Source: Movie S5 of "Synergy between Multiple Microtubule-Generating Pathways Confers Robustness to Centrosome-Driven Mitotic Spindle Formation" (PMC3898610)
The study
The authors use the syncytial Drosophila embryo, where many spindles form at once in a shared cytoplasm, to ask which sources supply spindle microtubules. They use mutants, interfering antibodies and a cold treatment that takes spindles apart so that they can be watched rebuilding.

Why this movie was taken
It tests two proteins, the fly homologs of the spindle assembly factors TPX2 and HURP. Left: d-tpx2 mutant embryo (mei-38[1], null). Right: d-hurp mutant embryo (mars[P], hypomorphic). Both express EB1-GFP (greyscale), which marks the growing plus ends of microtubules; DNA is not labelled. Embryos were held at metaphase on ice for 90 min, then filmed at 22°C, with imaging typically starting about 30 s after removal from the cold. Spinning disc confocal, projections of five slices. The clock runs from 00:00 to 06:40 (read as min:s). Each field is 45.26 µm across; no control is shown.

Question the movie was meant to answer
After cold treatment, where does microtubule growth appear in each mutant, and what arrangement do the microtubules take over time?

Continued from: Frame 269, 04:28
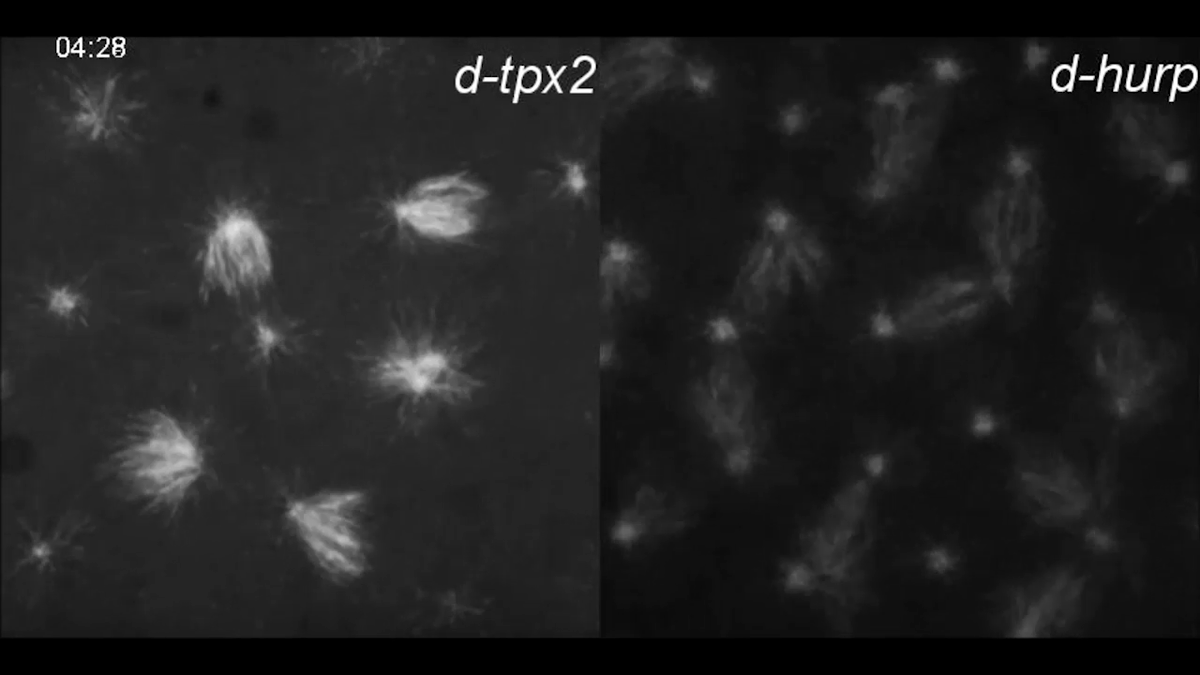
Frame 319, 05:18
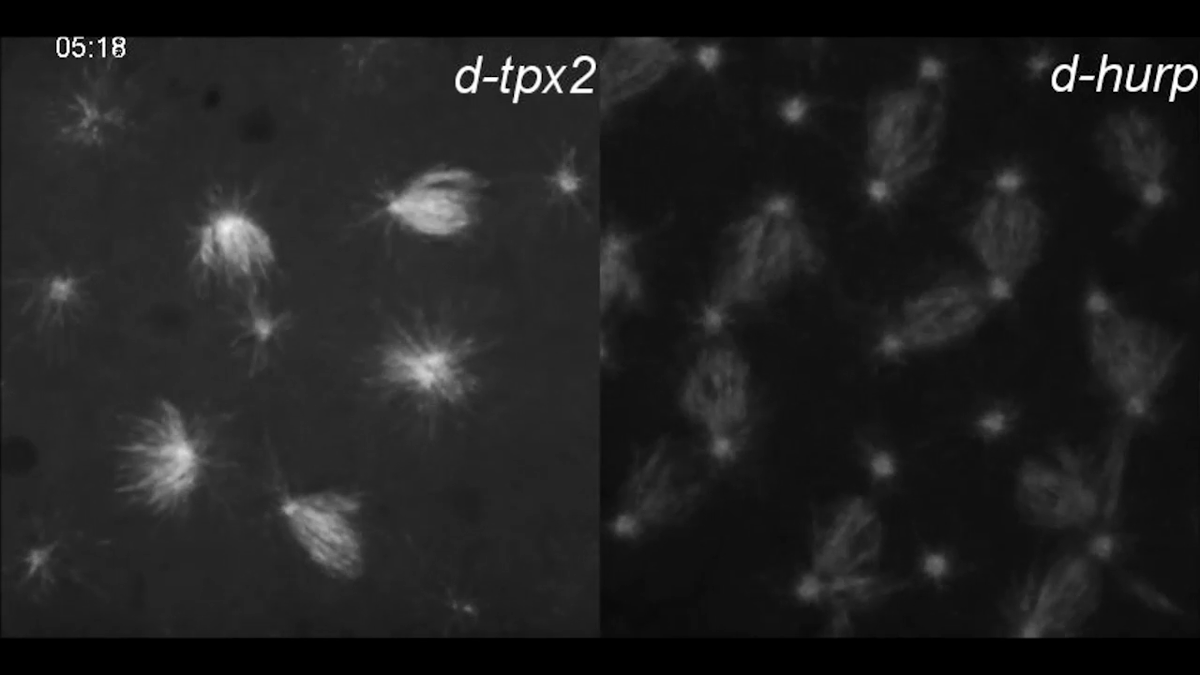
In the d-hurp embryo, loose threads are tightening into lens-shaped spindles anchored at both poles, so bipolarity is established despite reduced HURP. Microtubules now mark their edges as much as their interiors, leaving them open, perhaps around unlabelled chromosomes; weak bundling could also explain this. Two-ended attachment is not secure everywhere: the lower spindle thins at its upper centrosome from about 05:00, makes contact once more, and has let go by 05:18, while a new bundle grows from its lower pole toward a different centrosome. The lower right array still lacks one centrosome. The narrow bundle between poles of neighbouring spindles persists and thickens, possibly overlapping asters or stray spindle microtubules. Centrosomes sharpen after 04:28 but continue to lose EB1 slowly, as growth moves from asters into spindles.

In the d-tpx2 embryo, the two merging centrosomes are no longer separable by about 04:54, leaving one radial array, unless one has rotated over the other along the viewing axis. The upper central body shortens and its centrosomes draw closer, from about 8.6 to 8 µm, while the lowest body gathers its frayed ends into a blunt, narrower tip without a visible centrosome, probably through motor-driven bundling.

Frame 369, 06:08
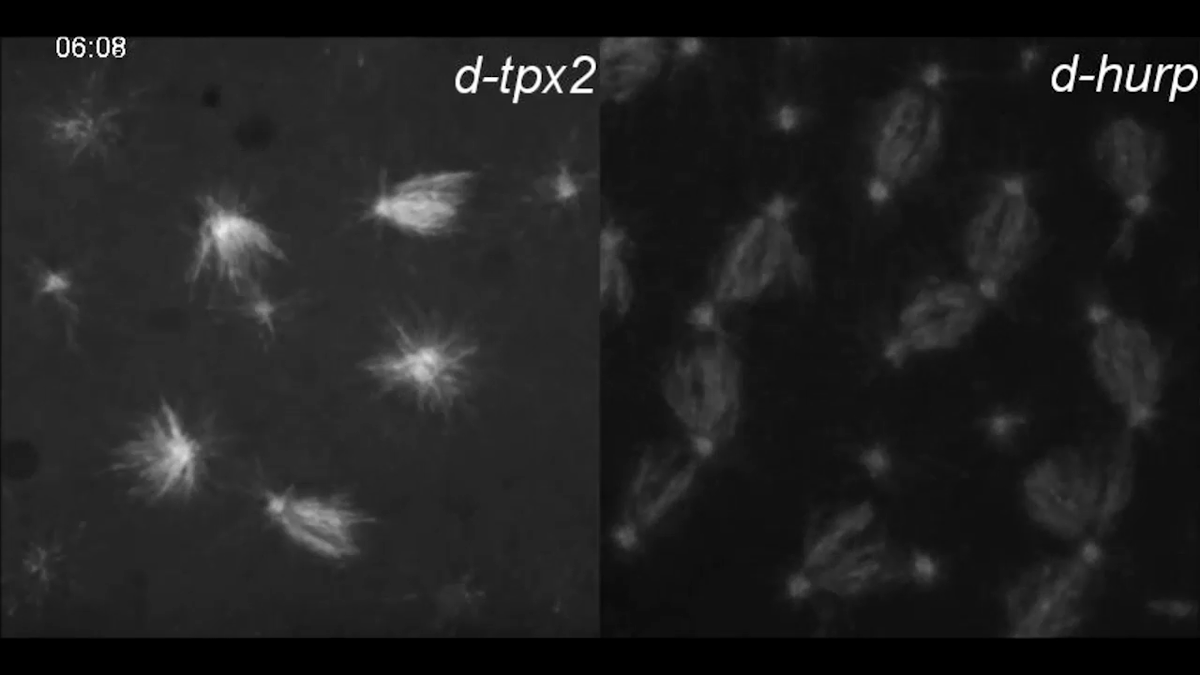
In the d-hurp embryo, slow assembly is now producing more complete two-poled spindles, so the second pole is reached late rather than never. The lower left array joins the centrosome above it by about 05:34, leaving three spindles linked through apparently shared poles. The right-hand spindle, which bulged sideways, straightens into a lens by about 05:50, probably as crosslinkers and motors align its microtubules. EB1-lined edges around dim centres persist, consistent with growth around unlabelled chromosomes. Recovery is uneven: the lower spindle stays detached from its upper centrosome while its microtubules reach a different one. Centrosomal EB1 keeps falling while the spindle signal holds, so growth is moving out of the asters rather than the whole signal simply bleaching.

In the d-tpx2 embryo, maturation takes another route: bodies remain dense but gain no firm second pole. The upper central body splits into diverging bundles as its centrosomes approach, from about 8 to 7 µm, and the lower left fan becomes more radial. In the upper right pair the far centrosome instead moves off, to more than 13 µm. The lowest body swings about 20° around its pole and keeps narrowing, although its tip stays frayed, so bundling continues without a second pole. Neither embryo shows anaphase-like elongation.

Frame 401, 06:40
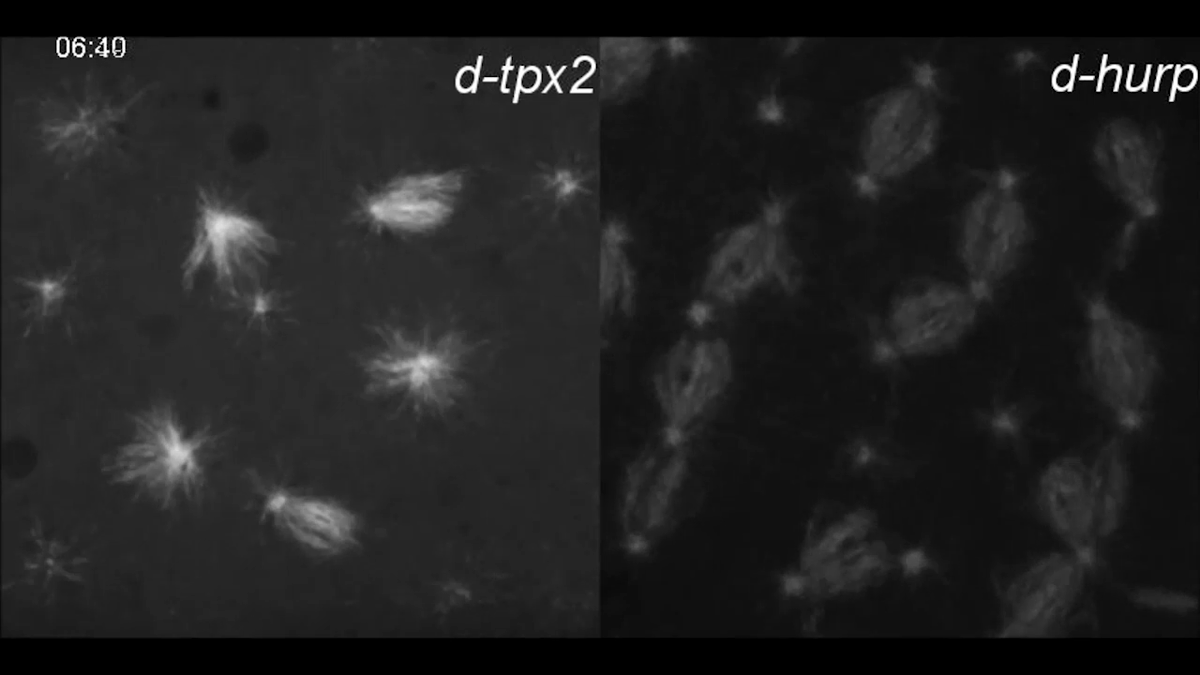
In the d-hurp embryo, microtubules are still being captured and aligned into two-poled spindles, including one with a changed partner. The lower spindle's body has swung away from the centrosome above it and by 06:40 fills the gap between two side-by-side centrosomes about 9.5 µm apart, leaving the original one with only a small aster. The lower left spindle broadens from a thin diagonal bundle into a lens. Attachment remains fragile: a centrosome shared by two left-hand spindles now sits slightly apart from both, and the lower right array still lacks one pole. Free centrosomes are expected here: they lie among the spindles of an uncooled d-hurp embryo in a companion movie, and centrosomes detach in embryos lacking Mars (PMC3617137).

In the d-tpx2 embryo, bodies stay dense but one-sided, with blunt or splayed free ends; the upper right far centrosome has receded to about 14 µm, and the collapsed pair stays radial.

Overall, centrosomes nucleate in both mutants. Losing d-TPX2 leaves early growth near presumed chromosomes at the pace of an apparent control, but the bodies sink into one pole instead of joining two. Reducing HURP delays that growth by about two minutes, yet permits bipolarity. With one embryo each and no DNA label, how much of each defect is gene-specific remains uncertain.

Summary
In this shared cytoplasm, spindles rebuild from centrosomal growth plus growth near presumed chromosomes, which motors and crosslinkers then organise into two poles. Both mutants nucleate microtubules at centrosomes from 00:00. In the d-tpx2 embryo, growth gathers between centrosomes within about 10–40 s, peaking 4–6 µm from the nearer one, and forms dense bodies by 01:12. Over the next two minutes these bodies sink into one centrosome while the free end draws back, so one-sidedness develops rather than being there from the start. The far centrosome keeps an aster but is joined weakly or not at all, and drifts away in two pairs. Two centrosomes sharing one fan become a single radial array by about 04:54.

In the d-hurp embryo, centrosomes carry only short rays until about 02:18, when wavy threads appear. Some arrays start mid-gap, others beside one centrosome; they form dim arrays by 03:08, reach second centrosomes by 03:52 in several pairs, and become open, lens-shaped, mostly two-poled spindles by 06:40, as EB1 at centrosomes fades. Neither embryo shows anaphase-like elongation.

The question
The movie answers this largely. In d-tpx2, growth starts at centrosomes and, almost at once, in the space between them, then takes a dense, one-sided arrangement (00:36, 01:12, 03:08, 06:40). In an apparent control rewarmed in a companion movie, growth gathers mid-gap on a similar schedule, where a DNA-labelled embryo has its chromosomes, but the bodies stay centred and join both poles. So the early growth probably does not need d-TPX2; the two-pole organisation after cold does seem to suffer. In d-hurp, growth is centrosomal only for more than two minutes (01:12), then appears late between centrosomes and forms sparse bipolar spindles (03:08, 06:40). The missing early growth is the clear defect. Whether the late growth is chromatin-driven, or astral microtubules captured and branched, is unresolved without DNA label, as is the part played by residual HURP. Both mutants build bipolar spindles in the uncooled companion movie, so cold helps to expose these defects. Only one embryo of each is shown.

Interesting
1. The d-tpx2 bodies begin near mid-gap and sink into one centrosome: in the upper right pair the peak moves from about 6 to 2 µm from it between 00:46 and 03:52, while the gap to the other centrosome widens from about 4 to 8 µm. Minus-end-directed transport without a balancing pull from the other pole could do this. The shift is clear in three pairs; the cause is a guess. Labelled chromosomes and kinetochores, with dynein or kinesin-14 (Ncd) inhibited, would test it.

2. Neighbouring d-hurp spindles apparently share poles, and the lower one changes partner between about 05:00 and 06:08 while some centrosomes stay unattached. Free centrosomes are also present in the uncooled d-hurp embryo, and embryos lacking Mars lose centrosomes from their spindles (PMC3617137), so the pool of unattached centrosomes may predate the cold, with capture depending on proximity. I am moderately confident; projection could merge separate poles. Three-dimensional imaging with labelled centrosomes and chromosomes, tracked from before cooling, would decide.

3. The d-tpx2 centrosomes sharing a fan close from about 5.5 to 2 µm between 01:52 and 04:28, then become inseparable. Inward motor forces may lack opposing overlap, or the pair may have turned toward the viewing axis. It is seen in one pair. d-TPX2 lacks the kinesin-5-binding domain of other TPX2 proteins (PMC3227607), so a direct loss of kinesin-5 (Klp61F) recruitment is not the obvious cause. Full-depth imaging of these arrays, with Ncd inhibited or Klp61F measured, would test this.

